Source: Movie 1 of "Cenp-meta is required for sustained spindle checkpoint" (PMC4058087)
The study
The authors film living neuroblasts in brains of third-instar Drosophila larvae, comparing wild type with cells lacking Cenp-meta (reported to be the fly relative of vertebrate Cenp-E), alone or combined with checkpoint mutations, to test what Cenp-meta does in mitosis and in the spindle checkpoint.

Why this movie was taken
It is the wild-type reference for measuring mitotic timing. One neuroblast expresses RFP-Spc25, a kinetochore protein of the Ndc80 complex, so bright spots report kinetochores; the frames appear in grey although the legend calls the label red. Single panel, untreated cell. Spinning-disk confocal at 21°C, 100× lens; each frame is a maximum projection of seven planes 1 µm apart, one frame every 20 s. The printed clock runs from -0.99 to 9.57 min; zero is probably nuclear envelope breakdown (NEB), but this is not stated. In the study NEB is scored when the signal becomes visible on kinetochores, and anaphase onset when sister kinetochores begin to separate. No scale is given for the movie.

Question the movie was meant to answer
How do kinetochores behave during mitosis in a wild-type neuroblast, and how long is the interval from NEB to anaphase onset?

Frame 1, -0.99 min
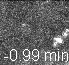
A larval neuroblast is a neural stem cell that divides repeatedly and asymmetrically, and each division must give both daughters a full set of four chromosome pairs, so 16 sister kinetochores have to attach correctly. The Ndc80 complex, of which Spc25 is a subunit, is the main link between kinetochore and microtubule. It also helps recruit the spindle checkpoint proteins, which restrain the APC/C while kinetochores remain unattached. Once attachment satisfies the checkpoint, securin and cyclin B are degraded, cohesin is cleaved and the sisters part. Cenp-meta, like vertebrate Cenp-E, is thought to help chromosomes align, so this wild-type cell sets the normal pace from NEB to anaphase onset against which the mutants will be judged.

The neuroblast is probably still in late prophase, with its envelope closed and little RFP-Spc25 on its kinetochores: its presumed territory shows diffuse signal and only one faint patch that rises above the noise, not a set of spots. The patch could be a trace of Spc25 at clustered centromeres or simply noise. This fits a clock set just before NEB, although the envelope itself is unlabelled. The intense clusters at the side probably belong to a neighbouring cell whose kinetochores already carry Spc25, though bright aggregates cannot be excluded from one frame.

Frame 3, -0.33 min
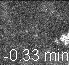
The neuroblast still shows no convincing kinetochore loading of RFP-Spc25, so it is probably in the last moments of prophase. The faint patch seen at -0.99 min weakens rather than brightens over 40 s, and the few specks in the cell's presumed territory now barely exceed the noise. Some could be the first kinetochores to load, which only persistence and brightening would show. In fly syncytial embryos, Spc25 and Nuf2 are kept out of the interphase nucleus and reach kinetochores only after envelope breakdown (PMC3352094). If that holds here, a uniformly dim cell just before zero is the expected state, with the Ndc80 attachment sites not yet built.

The intense neighbouring structure is mobile: over 40 s its main mass shifts away from the neuroblast until the edge of the field cuts it, leaving a small, dimmer group behind. Kinetochores regrouping in an adjacent mitotic cell could do this, but so could moving aggregates or tissue drift, so its identity remains open.

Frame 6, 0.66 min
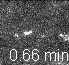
The neuroblast has entered mitosis: RFP-Spc25 has loaded onto its kinetochores, which makes them able to capture microtubules. The signal appears abruptly. A bright cluster stands out at clock 0.00, where 20 s earlier there were only faint specks, so zero does match NEB as the study scores it. This speed suggests that envelope permeabilisation let an existing pool of Ndc80 complex bind waiting centromeres, rather than new synthesis; in fly embryos, too, Spc25 recruitment begins only after NEB (PMC3352094). Kinetochores entering the imaged planes at the same moment could make the onset look sharper than it is.

The kinetochores then begin to rearrange, as in early prometaphase. The central cluster becomes more compact, a second group brightens on one side of it, and a dim spot on the other side moves away. That dim spot can probably be traced back to the last note's specks, so some may have been the first loaders. Capture by spindle microtubules probably drives these movements, though the spindle is unlabelled. Far fewer than 16 spots are resolved, so each cluster probably holds several kinetochores. With attachment incomplete, the checkpoint should now be restraining the APC/C.

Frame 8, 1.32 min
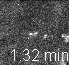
The neuroblast is in prometaphase, and the kinetochores that can be seen draw somewhat closer together, perhaps the start of congression. The outlying group approaches the main cluster slightly by 0.99 min, and at 1.32 min only a faint trace of it is left close to the cluster's edge. The once-dim spot on the other side stops moving away and its gap narrows by about a quarter. Some common drift is likely, because the neighbouring structure shifts the same way, but drift alone cannot bring separate groups together. Microtubule capture and motor-driven transport probably do this; Cenp-meta may contribute, but this movie cannot show it.

Much of the apparent gathering is uncertain, because the summed kinetochore signal falls by about a third between 0.99 and 1.32 min. Kinetochores are unlikely to shed Spc25 that fast in prometaphase, so some have probably left the 7 imaged planes. The main cluster's change from lumpy to two elongated groups may partly reflect this. It is unlikely to be anaphase, since other kinetochores are still scattered.

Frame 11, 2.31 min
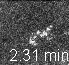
The neuroblast is in active prometaphase, and most of its kinetochores come into view. By 1.65 min new RFP-Spc25 spots appear to one side of the central pair, and by 1.98 min another group has appeared on the opposite side. The central groups already in view do not fly apart meanwhile, so the wide spread comes from newly visible kinetochores rather than from scattering. Twenty seconds later most lie in one oblique, irregular band whose two ends lie where these new groups were, with a faint group still off it.

This fits chromosomes being captured and drawn together from different parts of the former nucleus until opposing microtubule attachments hold them. The band could be an immature metaphase plate seen edge-on, or kinetochores strung out along the spindle; without labelled microtubules its orientation is unknown.

Total kinetochore signal rises by more than half between 1.98 and 2.31 min. Further Spc25 loading could contribute, but kinetochores moving into the 7 imaged planes fit such a fast step better. Sisters show no coordinated separation into two sets, so anaphase has not visibly begun.

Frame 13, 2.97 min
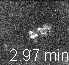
The neuroblast is still in prometaphase and is drawing its kinetochores closer together, although not yet into a clean metaphase plate. By 2.64 min the faint off-band group is gone and a bright limb lies near its place on the main array, so those kinetochores have probably joined it. The far end of the array then moves inward, and by 2.97 min the array is shorter and less oblique. This fits continuing capture and chromosome movement by the unlabelled spindle; one faint spot beside the brighter cluster may be a kinetochore still to be aligned.

The kinetochores now form two unequal clusters, one compact and bright, the other dimmer and blurred, probably partly because it moved in depth. They barely separate and the array does not lengthen, so this is more likely chromosomes regrouping than anaphase. The checkpoint is presumably still restraining the APC/C, but this marker does not report it.

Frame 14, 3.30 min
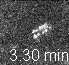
The neuroblast has brought its kinetochores into metaphase-like order: within 20 s the two irregular clusters become two roughly parallel rows with a narrow dark gap between them. This is what bi-oriented chromosomes should look like edge-on, each sister kinetochore facing its own pole while cohesin holds the pair together under tension. The spindle axis would then run across the rows, which favours the immature-plate reading of the oblique band at 2.31 min over kinetochores strung along the spindle.

Alignment may not be complete, since one spot lies just off the end of the rows. The faint spot beside the brighter cluster also persists, now as a dim tail just outside the end of one row, so it may be a kinetochore that has still not joined the plate.

Paired rows could also mark the first moment of anaphase, but the gap is narrow and only steady widening would show that. More likely the cell is about 3.3 min past NEB and not yet in anaphase; whether the checkpoint is already satisfied cannot be seen.

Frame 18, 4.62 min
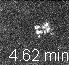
The neuroblast is holding its chromosomes in a metaphase-like state without starting anaphase. In the best-resolved part of the array, the two kinetochore rows stay about as far apart at 4.62 min as at 3.30 min. Stable spacing for about 80 s is what bi-oriented sisters still held by cohesin should show, so the last note's alternative of early anaphase is now unlikely.

The chromosomes still shift within this array. A break between two kinetochore groups becomes clear by 3.96 min and mostly closes by 4.29 min, leaving the array shorter and less tilted. That closure argues against sister separation, since cleaved cohesin would not let the two sets rejoin.

Alignment looks incomplete. A spot lies outside one row in most frames, and another appears beyond the far end by 4.29 min. These may be late-aligning kinetochores that could keep the checkpoint active, although they might also be attached kinetochores entering the imaged planes. NEB to anaphase onset therefore probably exceeds 4.6 min.

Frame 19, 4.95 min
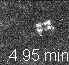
The neuroblast remains in metaphase and is tidying its alignment. In the half of the array that was a jumble at 4.62 min, the kinetochores now form two facing groups with a dark gap between them, so paired rows extend across most of the plate. Spacing between the rows is essentially unchanged at both ends, which suggests that spindle pulling is still balanced by cohesin and that the sisters have not begun to part. The whole array also shifts sideways together, as spindle movement or tissue drift would do.

The dim spot beyond the far end is no longer there, while a brighter one sits at the end of the nearest row. If these are the same kinetochore, it has moved in toward the plate, as late alignment would predict, although 20 s sampling leaves the match uncertain. The other outlying spot, outside the opposite end of that row, persists, so alignment may still be incomplete. NEB to anaphase onset now probably exceeds 4.95 min.

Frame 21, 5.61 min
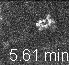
The neuroblast is still in metaphase and has not separated its sister chromatids. In the middle of the plate, facing kinetochores stay about as far apart at 5.61 min as the paired rows were at 4.95 min, so cohesin is probably still resisting spindle pull.

The kinetochores do rearrange. By 5.28 min signal joins the rows at their ends, and by 5.61 min a compact, ring-like group surrounds the dark gap. The plate may have tilted relative to the imaging axis, or chromosomes may have shifted within it; one projection cannot distinguish these.

The persistent outlying spot is still separate at 5.28 min, but a broader, dimmer spot touches the array near its place at 5.61 min. If it is the same kinetochore, it has moved inward, as late alignment would predict. At the opposite end, a group now projects outward, but this is local and partly a shift of that whole end, not coordinated anaphase. NEB to anaphase onset therefore probably exceeds 5.6 min.

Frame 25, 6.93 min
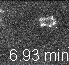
The neuroblast is still in metaphase and brings what may be its last stray kinetochore group into line. The group projecting from one end of the plate at 5.61 min stands apart as a distinct spot at 6.27 min, lies closer at 6.60 min, and by 6.93 min has probably merged with the end of the nearer row. Kinetochores off the plate can thus be recovered late, presumably by spindle microtubules and motors. A sharp new spot beyond the opposite row appears only at 6.93 min, so it is not yet evidence of another straggler.

The plate turns less oblique and ends as two facing rows around an open centre. The rows lie farther apart at the end where the group rejoined, but spacing at the other end fluctuates without steady growth. Stretching of sister pairs, plate tilt or the very start of anaphase could explain this. Without sustained separation along the whole plate, anaphase onset probably lies at or beyond 6.9 min after NEB.

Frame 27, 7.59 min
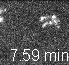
The neuroblast is still in metaphase, with its chromosomes shifting inside a plate that has not split. At 7.26 min the kinetochores cluster toward the two ends of the plate, leaving a gap in one row. By 7.59 min the opposite row bows inward, so the open centre narrows in the middle and at one end while the rows move slightly apart at the other end. Narrowing after widening makes the start of anaphase at 6.93 min unlikely, because sisters freed from cohesin should keep separating along the whole plate. Changing tension across bi-oriented pairs or tilt of the plate could cause this; the projection cannot tell them apart.

The spot just off the plate at 6.93 min is not distinct at 7.26 min, but a broader spot lies near its place at 7.59 min. It may be a kinetochore still wandering at the plate's edge or moving through the imaged planes, so complete alignment remains uncertain. NEB to anaphase onset therefore probably exceeds 7.6 min.

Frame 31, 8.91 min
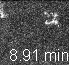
The neuroblast holds a well-ordered metaphase for most of this interval and probably starts anaphase at its end. By 7.92 min the kinetochores form two nearly straight, facing rows, the clearest bi-orientation so far, and row spacing changes little through 8.58 min, so cohesin is probably still balancing spindle pull.

At 8.91 min the rows are farther apart along the whole plate. They splay by about half over 20 s at one end and by roughly a third at the other, where signal still bridges the gap. Their average spacing now exceeds that in any earlier frame, which makes this more than another local fluctuation. It probably marks the first sisters released after securin destruction and cohesin cleavage, although stretched pairs or a tilted plate could contribute. Continued widening would establish anaphase.

A kinetochore spot lies just outside one row at 8.91 min, near an extension of that row at 8.25 and 8.58 min. It may be attached there rather than a straggler, so its position does not reveal checkpoint state. NEB to anaphase onset is thus probably at least 8.6 min and most likely about 8.9 min.

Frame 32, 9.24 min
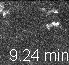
The neuroblast is in anaphase: its sister kinetochores have parted into two sets along the whole plate. At the end where signal still bridged the rows at 8.91 min, the bridge is gone and the gap has grown by about two-thirds in 20 s, well beyond earlier fluctuations. The sets move in opposite directions, which tissue drift cannot explain. The checkpoint must therefore have released the APC/C beforehand, allowing separase to cleave cohesin, and shortening kinetochore microtubules probably now pull the sisters poleward.

The widening at 8.91 min was thus probably the first separation, putting NEB to anaphase onset at about 8.9 to 9.2 min, depending on which frame is scored.

No bright kinetochore is stranded between the sets, though a dim tail of one set reaches toward the gap and may be trailing. That set is also fainter, with roughly two-thirds of the other's signal, perhaps because it lies partly outside the imaged planes, so equal segregation cannot be counted here.

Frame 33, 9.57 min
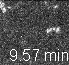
The neuroblast drives its two sister kinetochore sets rapidly apart, which confirms anaphase. Their spacing nearly doubles in 20 s, a larger gain than in the previous interval, as expected once cohesin no longer holds the sisters. Both sets move outward by similar amounts, though the neighbouring structure also shifts, so each set's own speed is uncertain. Kinetochore-microtubule shortening and spindle elongation could both contribute; with unlabelled poles they cannot be separated.

The zone between the sets is now clear. The dim tail seen at 9.24 min has probably moved outward with the fainter set, and the group lying apart at the end of that set keeps pace too. That suggests attached kinetochores rather than strays. The brighter set resolves into several groups. The fainter set loses over 40% of its signal as it reaches the edge of the field, so part of it may be cut off, and equal segregation is plausible but uncounted.

The movie ends before cytokinesis. This wild-type cell aligned its kinetochores, held metaphase, then took about 8.9 to 9.2 min from NEB to anaphase onset.

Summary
A neuroblast must attach paired sister kinetochores to opposite spindle poles before cutting the cohesin that joins them. Ndc80 complex, reported here by RFP-Spc25, provides the attachment. From other work, unattached kinetochores keep the checkpoint restraining the APC/C. This cell shows only faint specks until clock 0.00, when kinetochore signal rises abruptly, consistent with envelope breakdown admitting a ready-made pool, as in fly embryos (PMC3352094). In prometaphase, few kinetochores are in view at first. More appear on both sides by 1.98 min, and most lie in an irregular oblique band at 2.31 min, probably through capture by unlabelled microtubules. Total signal drops by about a third at 1.32 min and rises by more than half at 2.31 min, so kinetochores probably move through the imaged planes. Paired, facing rows appear at 3.30 min, as expected of bi-oriented sisters. The plate keeps rearranging, and apparent outliers rejoin as late as 6.93 min. Row spacing rises only slightly, by about a fifth, through 8.58 min. It then grows by nearly half at 8.91 min, by over half again at 9.24 min and nearly doubles by 9.57 min. The checkpoint, APC/C and separase steps are inferred from this behaviour.

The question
The movie answers the question clearly for timing and partly for kinetochore behaviour. NEB, scored by kinetochore signal, falls at 0.00 min, after dim frames at -0.99 and -0.33 min. Anaphase begins at 8.91 min if the first widening of the rows counts, or at 9.24 min if two fully separate sets are required, giving about 9 min with 20 s sampling. Another study, also scoring NEB by RFP-Spc25, reports 9.2 ± 0.6 min for wild-type neuroblasts (PMC5155540), so this cell looks typical. Kinetochores come into view and collect in a band (1.65 to 2.31 min), pair in rows (3.30 min) and hold metaphase (clearest at 7.92 to 8.58 min) before segregating (8.91 to 9.57 min). Individual kinetochores are not all resolved, so complete alignment and equal segregation remain unproven. One cell cannot itself give the wild-type range or test Cenp-meta's role.

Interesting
First, the cell waits about 5.6 min between paired rows (3.30 min) and first separation (8.91 min). Late-aligning kinetochores could keep the checkpoint active, or cyclin B and securin destruction could take that long. In other wild-type neuroblasts, Mad2 leaves kinetochores 1.8 ± 0.9 min before anaphase, and half the cyclin B takes 4.8 ± 1.0 min to go after the plate forms (PMC4660220), so both may contribute. I am fairly sure of the delay but not its cause; imaging Mad2 with cyclin B and Spc25 in one cell would separate these.

Second, sister separation at 8.91 min is uneven: the rows widen by about half at one end and a third at the other, where signal still bridges them. Cohesin may be lost unevenly, or the plate may be tilted. Confidence in a true delay is low; faster three-dimensional imaging of many cells, with tagged cohesin, would test it.

Third, one anaphase set is fainter, with about two-thirds of the other's signal at 9.24 min and about a third at 9.57 min, when it reaches the edge of the field. Imaging depth and cropping are the likeliest reasons, but unequal kinetochore loading is possible, as CENP-A asymmetry is reported in fly germline stem cells, with Ndc80 asymmetry in males (PMC8564616). Confidence in a biological difference is low; deeper, wider stacks with Spc25, CENP-A and a cell-polarity marker would test whether the neuroblast side consistently carries more.

